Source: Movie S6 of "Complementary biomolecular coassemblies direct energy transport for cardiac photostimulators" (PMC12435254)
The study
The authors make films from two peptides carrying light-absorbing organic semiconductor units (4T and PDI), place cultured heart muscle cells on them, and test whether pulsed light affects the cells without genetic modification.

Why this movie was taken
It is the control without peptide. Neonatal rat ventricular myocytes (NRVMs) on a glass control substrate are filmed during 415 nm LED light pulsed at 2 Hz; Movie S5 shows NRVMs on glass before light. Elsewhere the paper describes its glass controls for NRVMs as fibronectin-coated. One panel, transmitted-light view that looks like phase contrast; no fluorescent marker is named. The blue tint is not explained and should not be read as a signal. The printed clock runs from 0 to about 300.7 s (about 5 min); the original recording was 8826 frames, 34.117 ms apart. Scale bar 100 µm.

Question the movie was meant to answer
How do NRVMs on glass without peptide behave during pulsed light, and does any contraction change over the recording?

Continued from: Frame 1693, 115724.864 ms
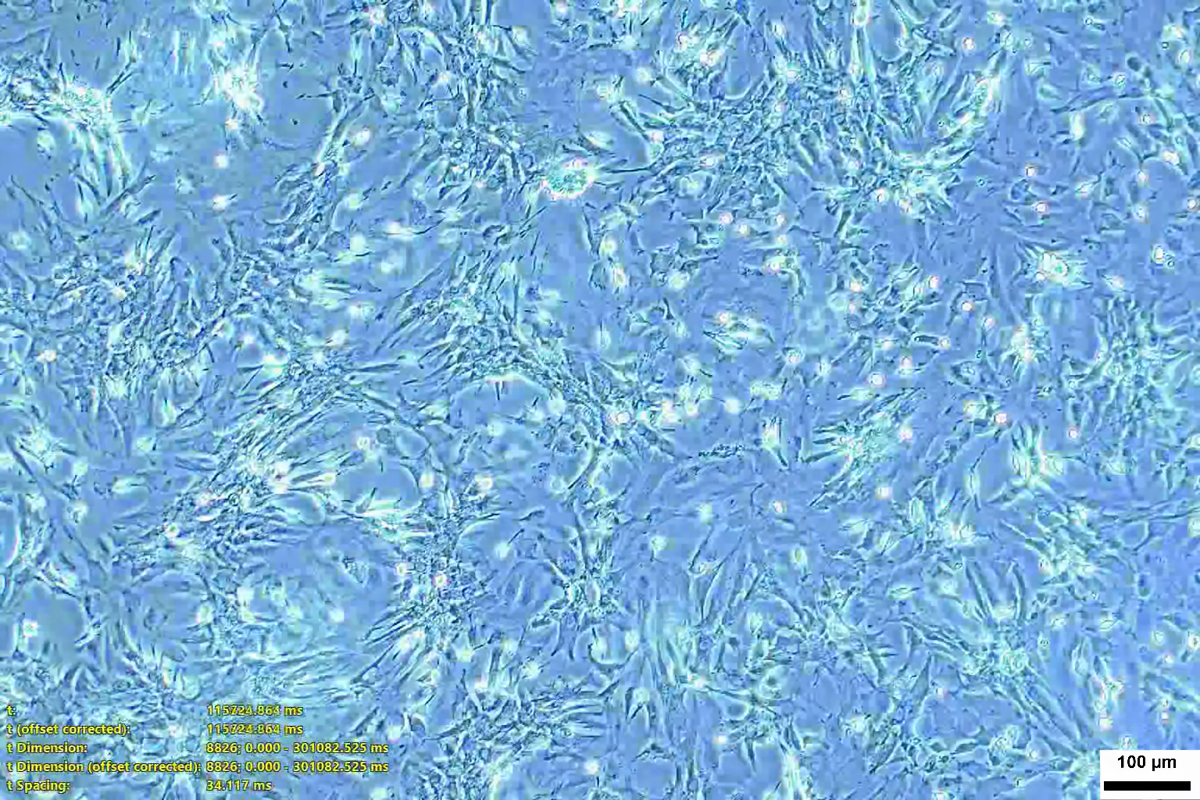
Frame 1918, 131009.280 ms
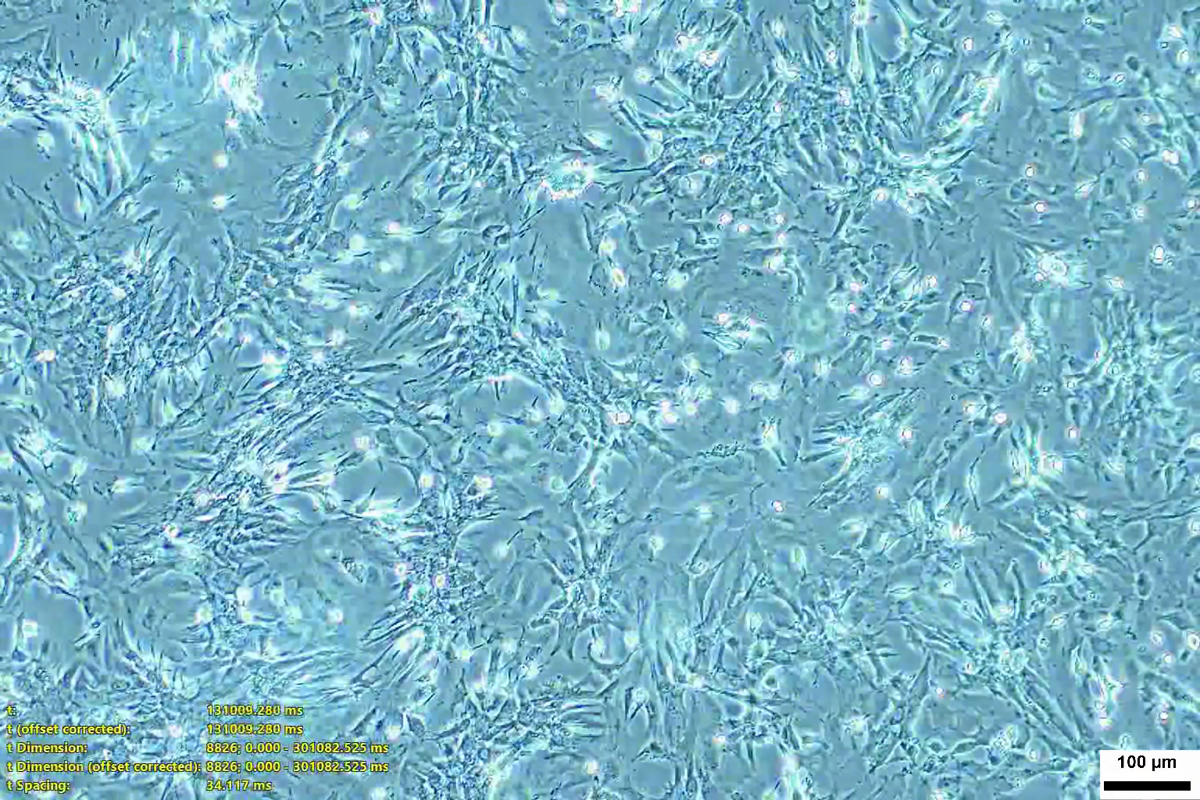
Contraction becomes more frequent, chiefly in the small border foci. At 120.1 s they contract with the largest network; at 123.9 s they lead and the network follows in the next image; at 126.1 and 127.7 s the larger border focus twitches without it. The granular network contracts separately at 128.3 s. The border focus may therefore have begun firing faster than the junction can pass, so some beats reach the large network and others are blocked.

This is the clearest rate change so far, but the light need not cause it. In Movie S5 the same field, before light, also shows patches starting and stopping runs of beats. The moments caught here follow no fixed phase of the pulse cycle. Fibroblasts could weaken such junctions: in neonatal rat cultures, coupled fibroblasts can depolarise myocytes and slow conduction [PMC3564921]. No marker identifies them here, so that part is a guess. Outlines recover after each twitch.

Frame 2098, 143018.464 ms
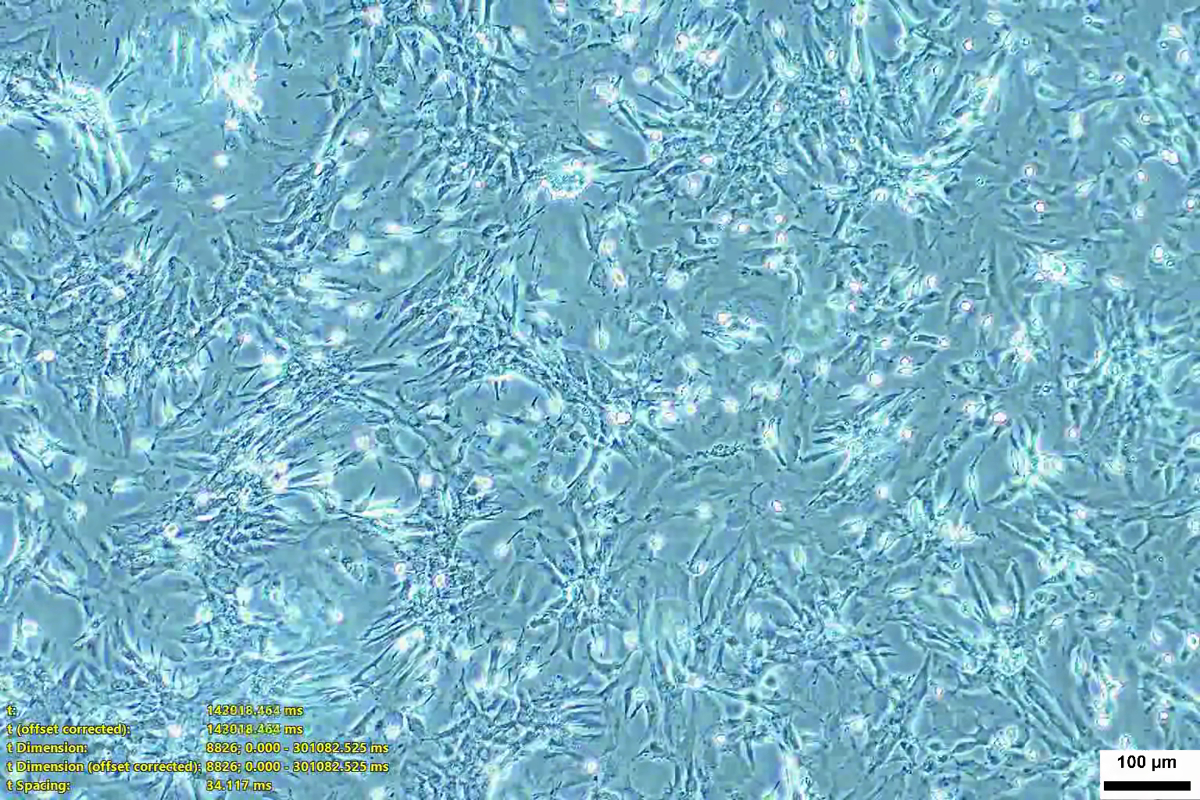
The largest network rests while its neighbours contract independently. The outlying group of foci pulls inward by up to about 5 µm at 135.9 s and recovers over several images. The two border foci shorten together at 137.6 and 142.5 s without carrying the large network. These beats again stop at the border, so conduction there looks intermittent rather than absent.

Pacing is not the explanation for any of them. Neonatal rat myocytes in other preparations can usually follow electrical stimulation near 2 Hz, yet contractions here are seconds apart. Without peptide, the light probably supplies too little inward current to reach sodium-channel threshold, while spontaneous depolarisation occasionally does. The cells are thus excitable but not entrained. Membrane voltage is not measured, so a small subthreshold effect of light cannot be excluded. Between twitches the foci return to their earlier outlines, and no contracture or detachment is visible.

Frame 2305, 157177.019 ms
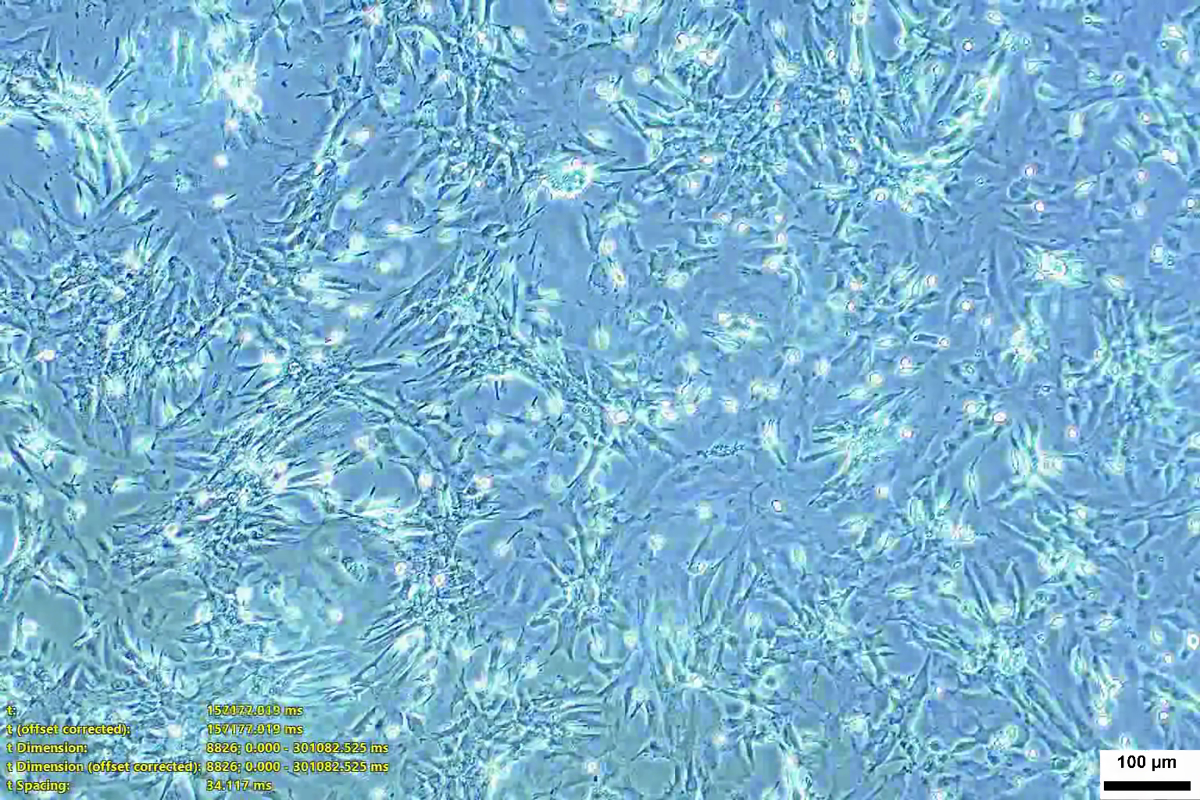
The border foci contract at 146.3 s alone and at 154.4 s with consequences: the largest network is caught pulled inward, by up to about 3 µm, in the next image at 155.0 s. This is again the order expected if excitation passes from the border into the network, and the failure at 146.3 s shows that it does not always get through. Such intermittent block is common where a small group of cells must excite a larger, partly uncoupled mass.

The network moves and then recovers its outline, so its adhesions hold under active tension. If this glass is fibronectin-coated, as elsewhere in the paper, integrins probably anchor the cells against each pull. The small isolated patch is still firing every few seconds. The network's contractions remain tens of seconds apart and show no relation to the 2 Hz light. Oxidant effects on sodium current or calcium release are not measured.

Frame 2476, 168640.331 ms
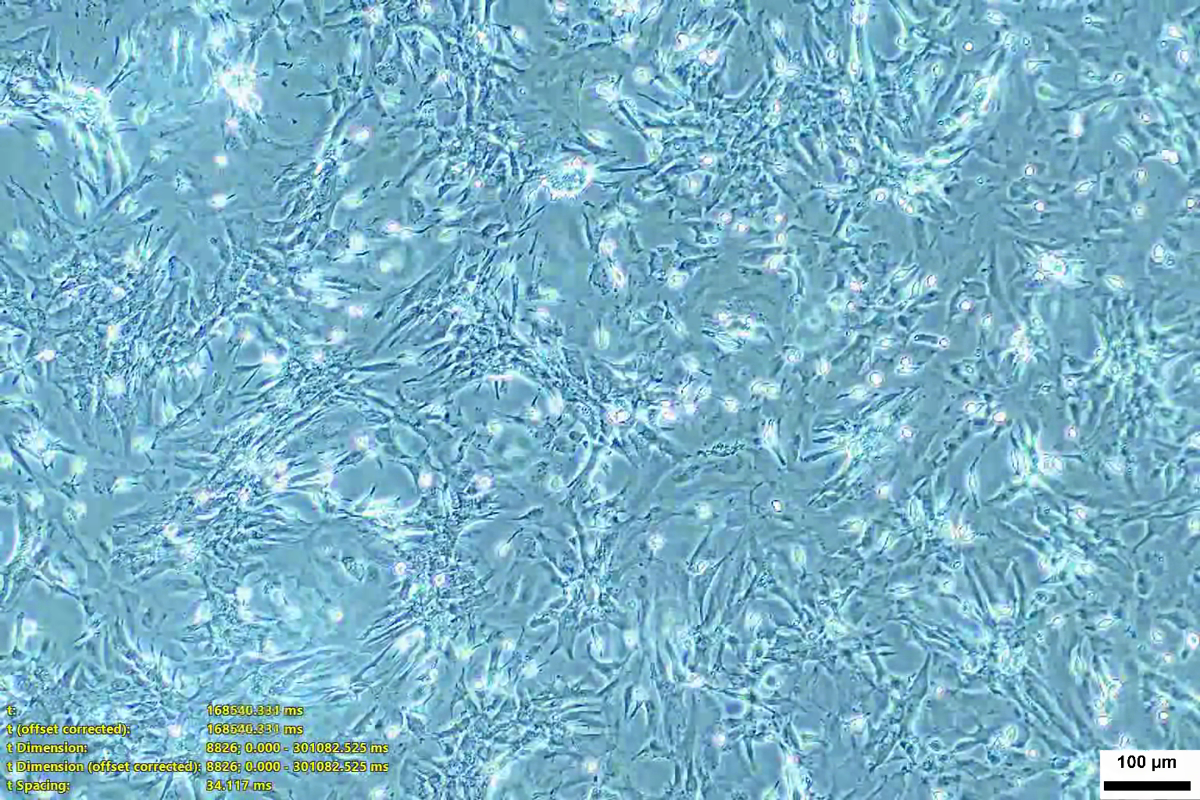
The larger border focus settles into a run of beats, caught at 158.3, 161.0, 164.3 and 167.5 s, roughly 3 s apart, while the largest network stays still. The focus draws its processes in by about 3 µm each time and relaxes by the next image or two. Its companion follows some of these beats but not the largest network, so a small cluster is pacing itself with exit block around it. Some beats may fall between images, so the true rhythm could be faster.

The run is far slower than the pulses and is caught at varied points of the light cycle. Local automaticity, from drifting membrane potential or spontaneous calcium release, explains it better than optical pacing. Warming could raise such a rate, since in other cultures temperature speeds spontaneous depolarisation; neither dish temperature nor heating by the light is given. A uniform warming would probably not select one focus, and no sustained shortening develops.

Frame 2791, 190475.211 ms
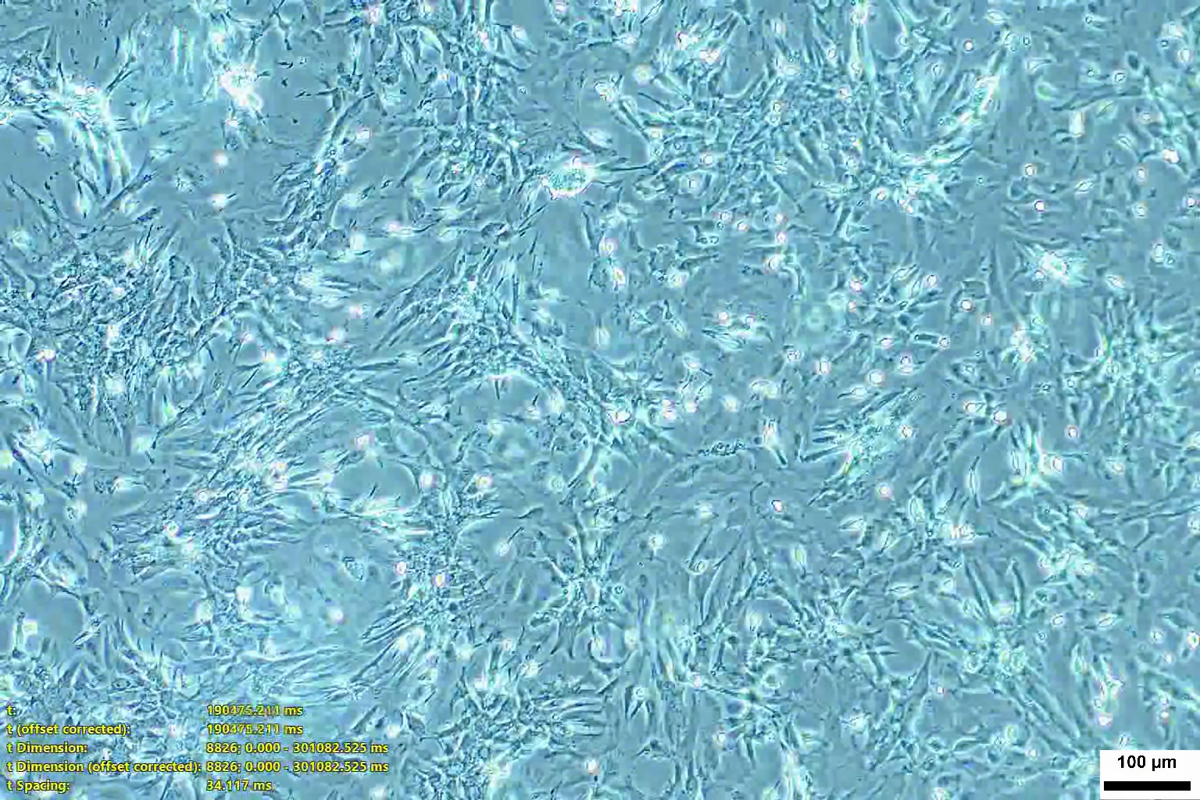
The border focus is now beating every 2-5 s, in at least seven images of this interval, and the largest network responds to some of these beats: it contracts at 171.9, 174.6 and 182.3 s, each time in the same image as the border focus. The fan, the foci and the cells around the rounded spaces pull in by up to about 4 µm. Two network twitches less than 3 s apart show that this network can recover quickly, so its earlier silences reflect lack of effective excitation rather than slow relaxation.

The ratio, about three responses to seven source beats, fits variable conduction across the border. It does not fit a 2 Hz drive, which delivered about 44 pulses. Movie S5 shows that, before light, this same network also fired in short irregular runs after long pauses, including beats 1-3 s apart. A cluster of contractions during light is therefore within its unlit behaviour.

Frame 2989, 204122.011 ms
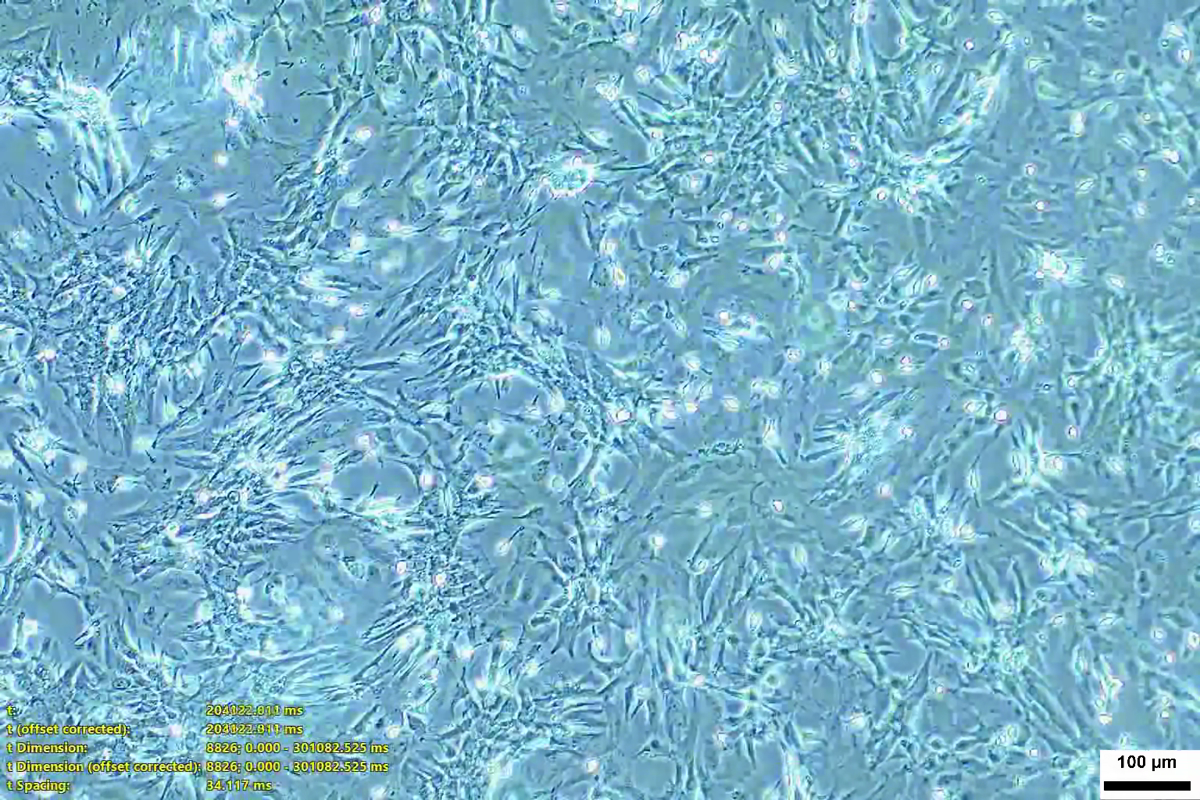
The border foci beat on while the largest network rests. The larger focus is caught shortening at 197.6, 200.3 and 204.1 s, and the small isolated patch keeps its own rhythm beside it. At about 203 s a few cells at the edge of the outlying group twitch, by up to about 3 µm, without the rest of that group. Excitation is therefore fragmented into units of very different size, as expected where coupling is patchy.

Native photosensitisers need not lie inside the cells. Common culture media can generate reactive oxygen species under blue light [PMC11432084], though the medium here is unspecified. A diffusing oxidant would probably act across the field and build with dose, whereas activity here is confined to particular foci. The round cells stay attached, the resting processes keep their lengths, and no widespread rounding or contracture appears, so any such stress remains below what shape reveals.

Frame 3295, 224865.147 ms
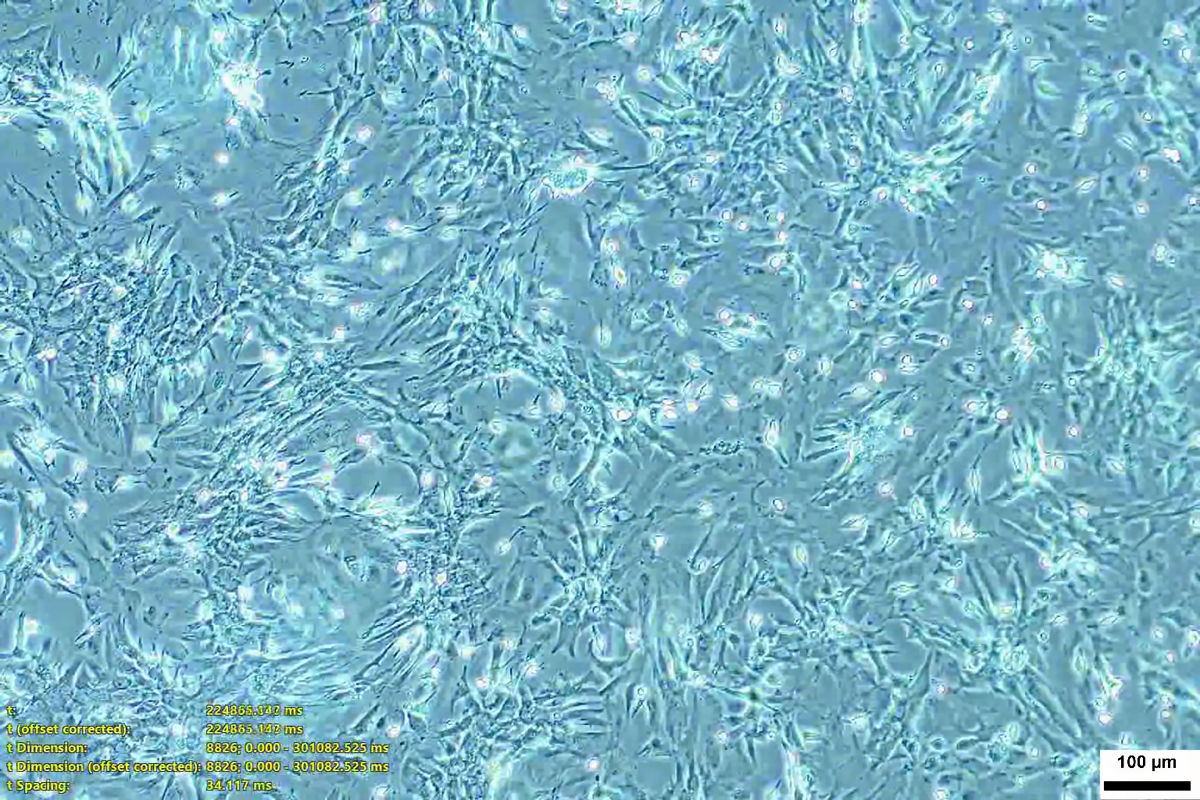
The border focus is at its busiest so far, caught shortening in at least seven images between 205 and 224 s. The outlying group contracts fully at 205.8 s, by up to about 5 µm, just after a border beat. At 210.1 s the largest network is weakly displaced one image after the border foci. Most border beats still fail to reach it.

Conduction in a healthy layer would be too fast to resolve: pure neonatal rat myocyte monolayers conduct at about 27 cm/s [PMC3564921], crossing this 1.4 mm field in about 5 ms. Shared twitches within one network fit that, but networks that contract separately, or follow in a later image, do not. Sparse or depolarised links between them probably delay or block the impulse. The beats scatter over the light cycle, so although contraction in this focus has become more frequent as exposure accumulates, the pulses do not time it. Round cells remain attached.

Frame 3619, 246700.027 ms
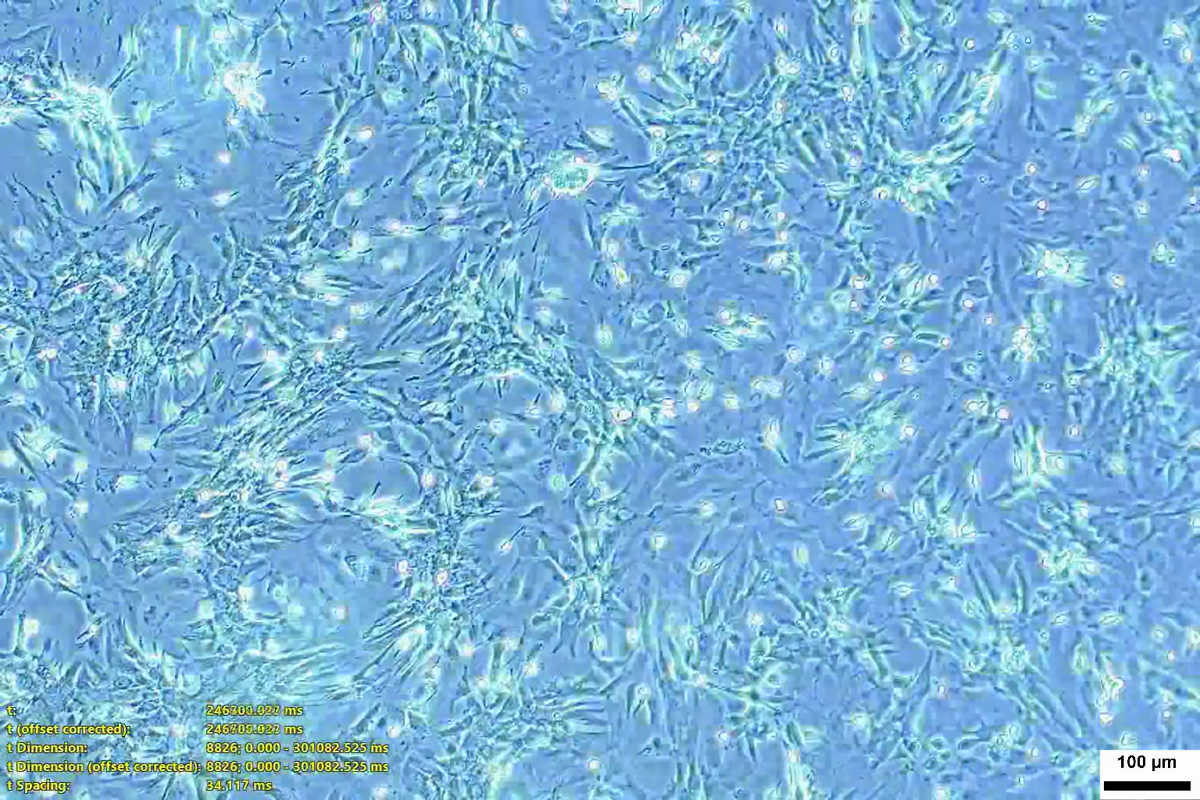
The border foci keep firing, in at least six images between 225 and 244 s, and one beat, at 236.9 s, carries the largest network with it. The fan and the foci pull inward by up to about 4 µm and largely relax by the next image. The granular network and the outlying group stay quiet. Most border impulses therefore still fail to enter the large network.

This is irregular capture of one cell group by another, not capture of every second or third light pulse. The network's contractions are separated by many pulses and by varying numbers of them, and the border beats themselves fall at all points of the light cycle. An unrelated spontaneous source with intermittent exit block explains both. Round cells stay attached; fainter outlines in some images are not cell loss. Calcium and voltage recordings would be needed to see whether blocked beats arrive as subthreshold depolarisations in the large network.

